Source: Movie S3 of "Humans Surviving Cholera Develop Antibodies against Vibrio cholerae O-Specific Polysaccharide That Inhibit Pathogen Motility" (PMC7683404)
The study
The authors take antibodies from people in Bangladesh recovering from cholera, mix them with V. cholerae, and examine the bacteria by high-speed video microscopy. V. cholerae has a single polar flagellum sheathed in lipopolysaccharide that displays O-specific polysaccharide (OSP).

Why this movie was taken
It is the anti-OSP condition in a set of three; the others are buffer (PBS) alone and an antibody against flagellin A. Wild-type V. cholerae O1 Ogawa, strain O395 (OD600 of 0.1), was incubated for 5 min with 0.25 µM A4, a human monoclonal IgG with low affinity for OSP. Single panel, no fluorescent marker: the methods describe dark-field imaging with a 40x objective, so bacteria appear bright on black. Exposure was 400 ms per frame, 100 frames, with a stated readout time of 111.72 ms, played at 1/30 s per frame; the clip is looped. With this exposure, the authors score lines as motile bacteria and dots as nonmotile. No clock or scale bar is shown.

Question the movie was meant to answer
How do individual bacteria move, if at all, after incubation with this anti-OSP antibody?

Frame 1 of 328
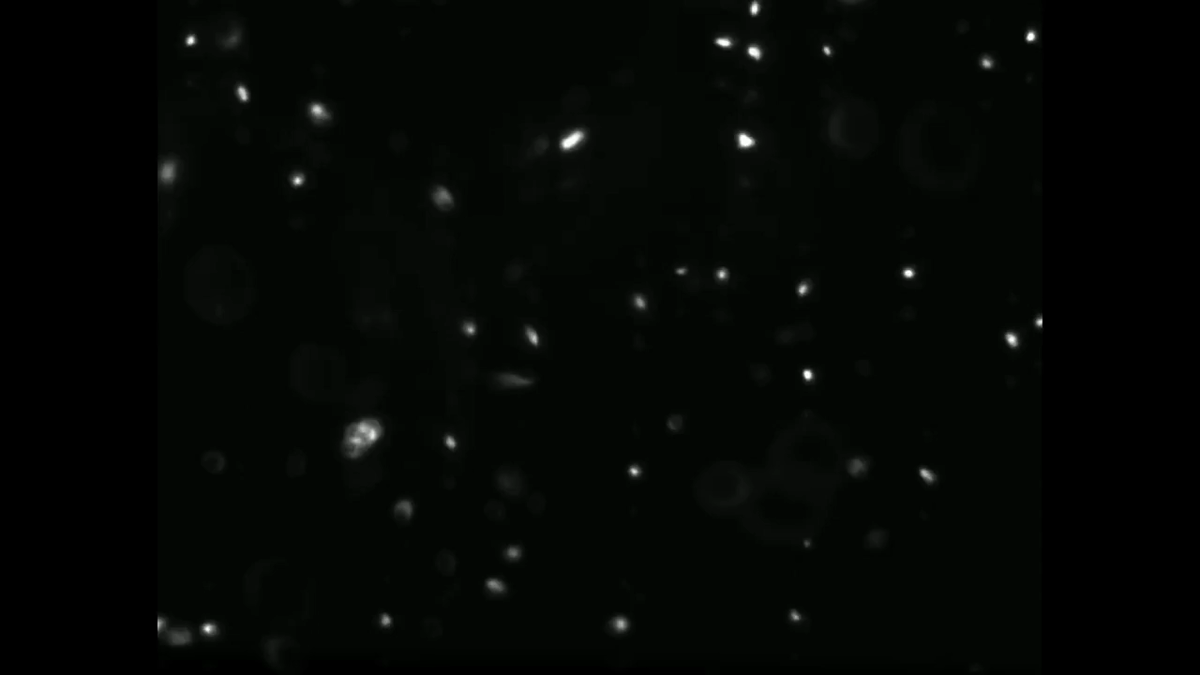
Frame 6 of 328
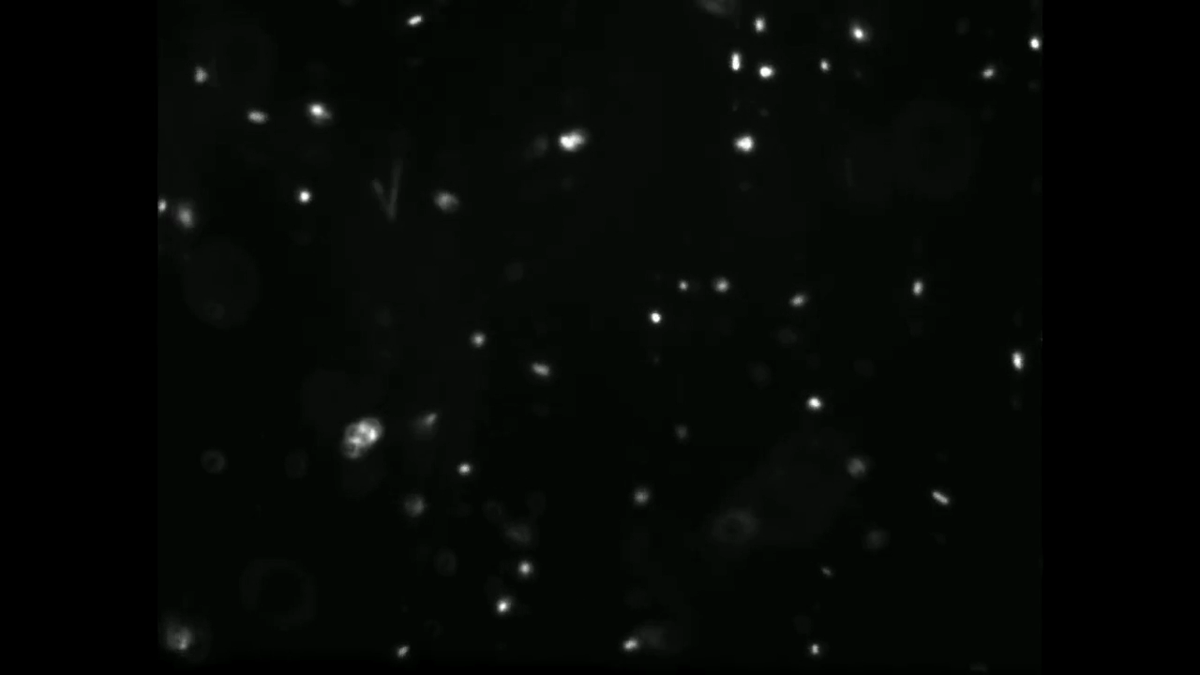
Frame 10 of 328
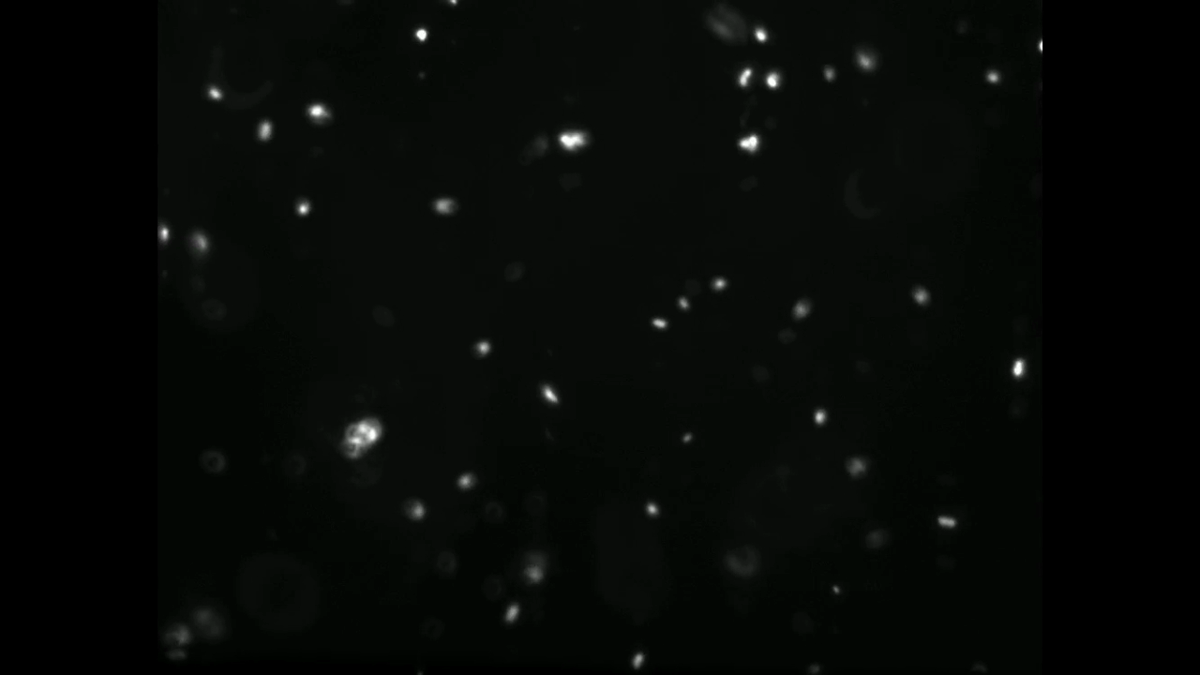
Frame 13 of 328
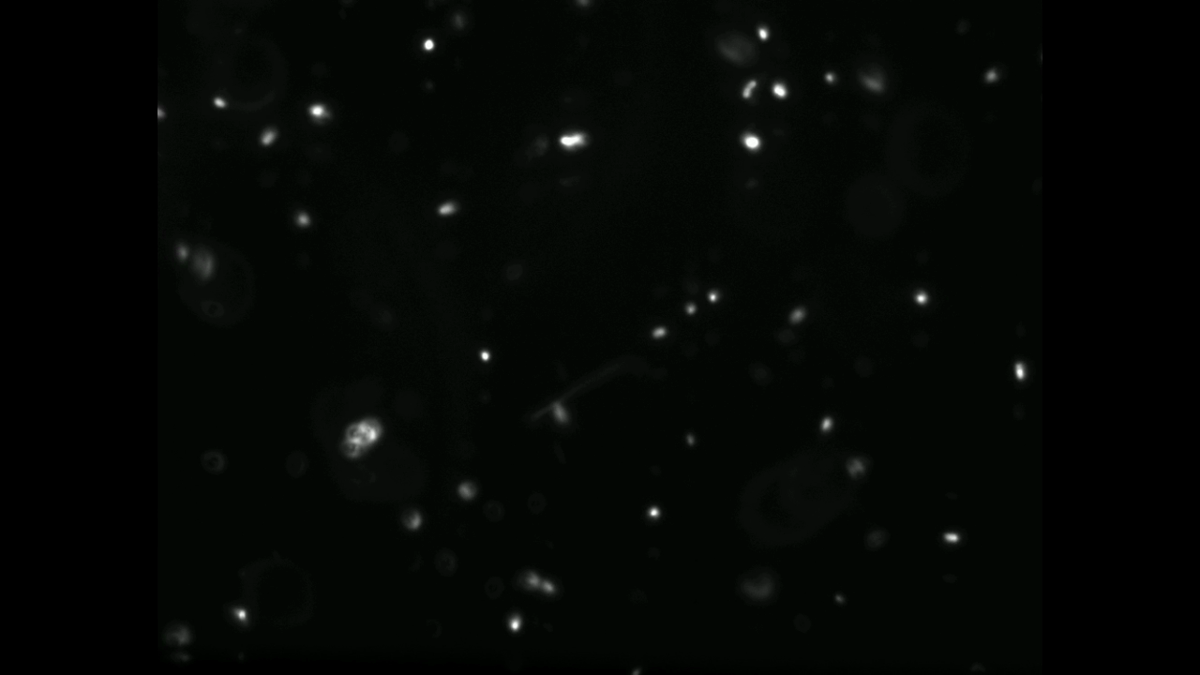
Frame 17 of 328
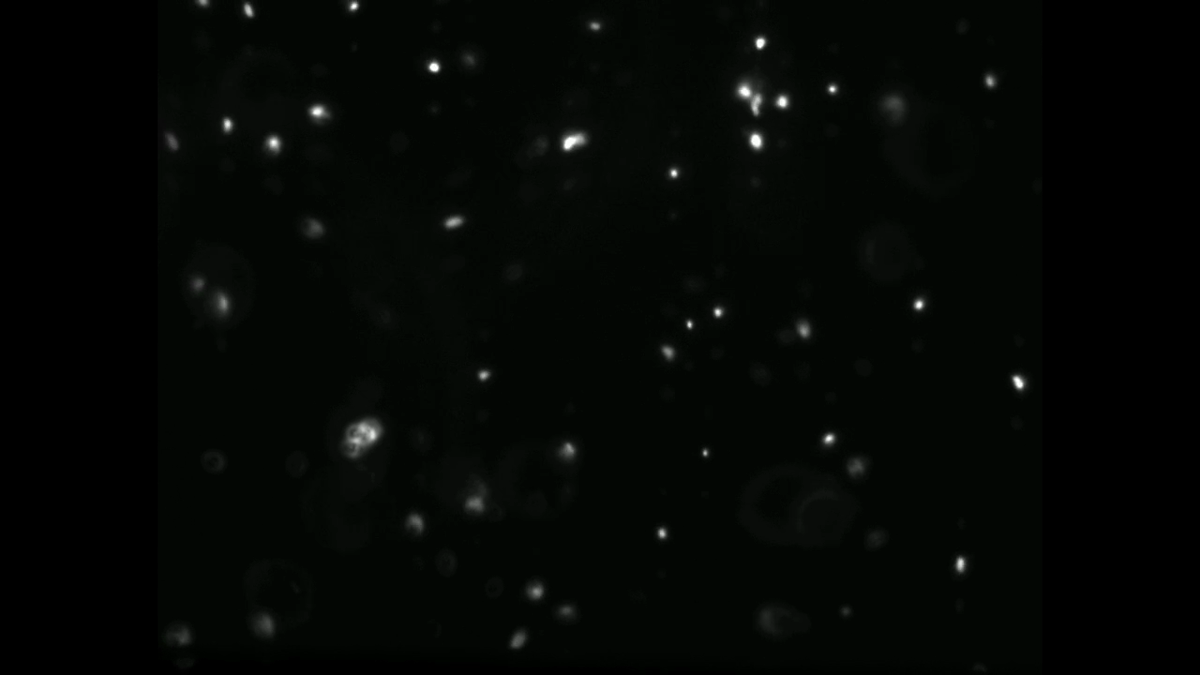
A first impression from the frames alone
Fast swimmers coexist with passive cells, suggesting near all-or-none arrest. Seen: most cells are dots or short ellipses carried with the drift, while a few draw tracks about six to eight cell lengths long in one 400 ms exposure, similar to the longest PBS tracks. A clear middle class of slow, steadily propelled cells is not obvious, although some short streaks occur. Known: binary arrest with survivors at normal speed is reported for related antibodies (PMC8092325). Inference: each cell may need to pass a crosslinking threshold, or escapees may differ in sheath, OSP display or bound A4. Nonmotile cells in the untreated stock and defocus both contribute to the mixture.

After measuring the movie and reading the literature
Antibody leaves few swimmers, some fast, some slow
In one movie of cholera bacteria mixed with an anti-OSP antibody, nearly all cells only drift and jiggle and a rare few draw long swimming tracks like those in buffer, but a few others make short tracks, so the split is not cleanly all-or-none.

What this movie cannot test comes first. It has one dose, no measure of bound antibody and no convincing view of a cell switching state, so the proposed per-cell crosslinking threshold is untested here. The one part that could be tested, absence of a middle class, came out against the finding.

Under A4, nearly every cell is a dot drifting with the fluid, and a rare cell draws a long track. Only frames 1-90 are independent. In 77 long dot tracks, motion across the flow is close to diffusive (exponent 1.14). Along the flow the spread is wide, and 9 of 77 differ from the drift by over 3 px per frame, which depth-dependent flow or slow swimming could explain.

Swimmers are scarce: 44 streak events in 88 frames, about 1.5% of counted objects, against 37% in PBS and 72% with anti-FlaA. The direction agrees with the paper's Fig 3, but the figures do not match closely: the paper has about 5% for A4 and 40% for anti-FlaA. Synthetic streaks of 30-100 px were recovered 58-100% in A4 and generally less well in the controls, so the scarcity is real.

Long tracks match PBS: median 52 px (21 A4 events) and 51 px (363 PBS events). A moderate slowing would be missed. Against this, A4 streaks of 15 px and longer are borderline shorter than in anti-FlaA (p=0.050), though not than in PBS (p=0.83).

Lengths decline smoothly with no gap, and only 8 of 65 streaks reach 60 px. A second search found 55 of 1,604 in-focus objects too mobile to link, 42 elongated, with 99 of 101 synthetic cells recovered at 12-30 px per frame. Five of seven candidates viewed make short tracks over several frames. One, at frames 54-61, draws 31-54 px per exposure but progresses only about 8 px per frame. These may be turning or oblique swimmers, intermittently arrested cells or impaired cells; similar lengths in PBS mean they do not show graded slowing.

The idea is already published. PMC8092325 found unchanged speed in remaining swimmers under human OSP antibodies and proposed a binding threshold requiring crosslinking. PMC12505965 complicates this with intermittent or permanent arrest without tethering. The source paper plots residual motility but, in the parts read, not track lengths.

Verdict: coexistence is real and already known; 'near all-or-none' fits the numbers of cells, but a sharp gap between the classes is not seen.

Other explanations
Not mutually exclusive.
1. Intermittent arrest: cells stop and start. For: PMC12505965 reports intermittent or permanent flagellar arrest under anti-OSP, absent without it; short tracks over several frames here. Against: no convincing dot-to-swimmer switch among the strips viewed, but no systematic search was made. About 30%.
2. Partial slowing of a minority. For: one slowly progressing cell at frames 54-61; shorter A4 streaks than anti-FlaA (p=0.050). Against: streak lengths not different from PBS (p=0.83); unlinked objects are only 55 of 1,604. About 20%.
3. Geometry: oblique paths, turns within 400 ms, passage through focus. Certainly contributes; poor account of frames 54-61. About 50% as main source of short tracks.
4. Non-motile stock cells explain all dots. Rejected as full account: PBS has 37% streaks and 41% unlinked objects; some dots must be such cells.
5. Detector artefact. Rejected for scarcity: injected 30-100 px streaks were recovered 58-100% in A4 (14/24 worst), and generally worse in PBS and anti-FlaA (worst 11/21 and 6/19), so the controls are under-counted more. Not rejected for fine length comparison: crowding and noise break streaks, and dim 100 px streaks measure about 74 px.

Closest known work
Nearest: PMC8092325 (opened). Same: human anti-OSP antibodies on V. cholerae O1 Ogawa; at partly inhibiting doses the remaining swimmers' mean speed does not differ from control (62 um/s in control); inhibition called binary, with a critical binding threshold, and Fab data that crosslinking is essential. Differs: GFP strain, direct tracking, several isotypes, mean speeds. Left as new here: only that one A4 dark-field movie has a continuous spread of track lengths with a few short-track cells, which does not overturn that result.
PMC12505965 (opened): anti-OSP G1 arrests flagella intermittently or permanently without visible tethering or crosslinking; different strain and antibody; an alternative to tethering.
PMC7683404 (source, opened): percent motile only.
PMC5749738 (not opened; search extract): anti-LPS antibody immobilises and agglutinates cells.

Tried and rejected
Simple thresholding merged dots and haloes in S1/S2; replaced by a transient-streak detector checked by injection. That detector misses moves of 10-20 px per frame, so an unlinked-object search with its own injections was added. A check and a check gave no printed counts, so no counts come from them. Looped footage excluded. The streak rate varies by third of the A4 movie (15, 9, 20 events), too few to call a trend. No micrometre scale applied because the movie has no scale bar. Short local tracks were viewed as strips only in A4, not matched by strips in PBS. Searches gave nothing nearer than the papers listed.

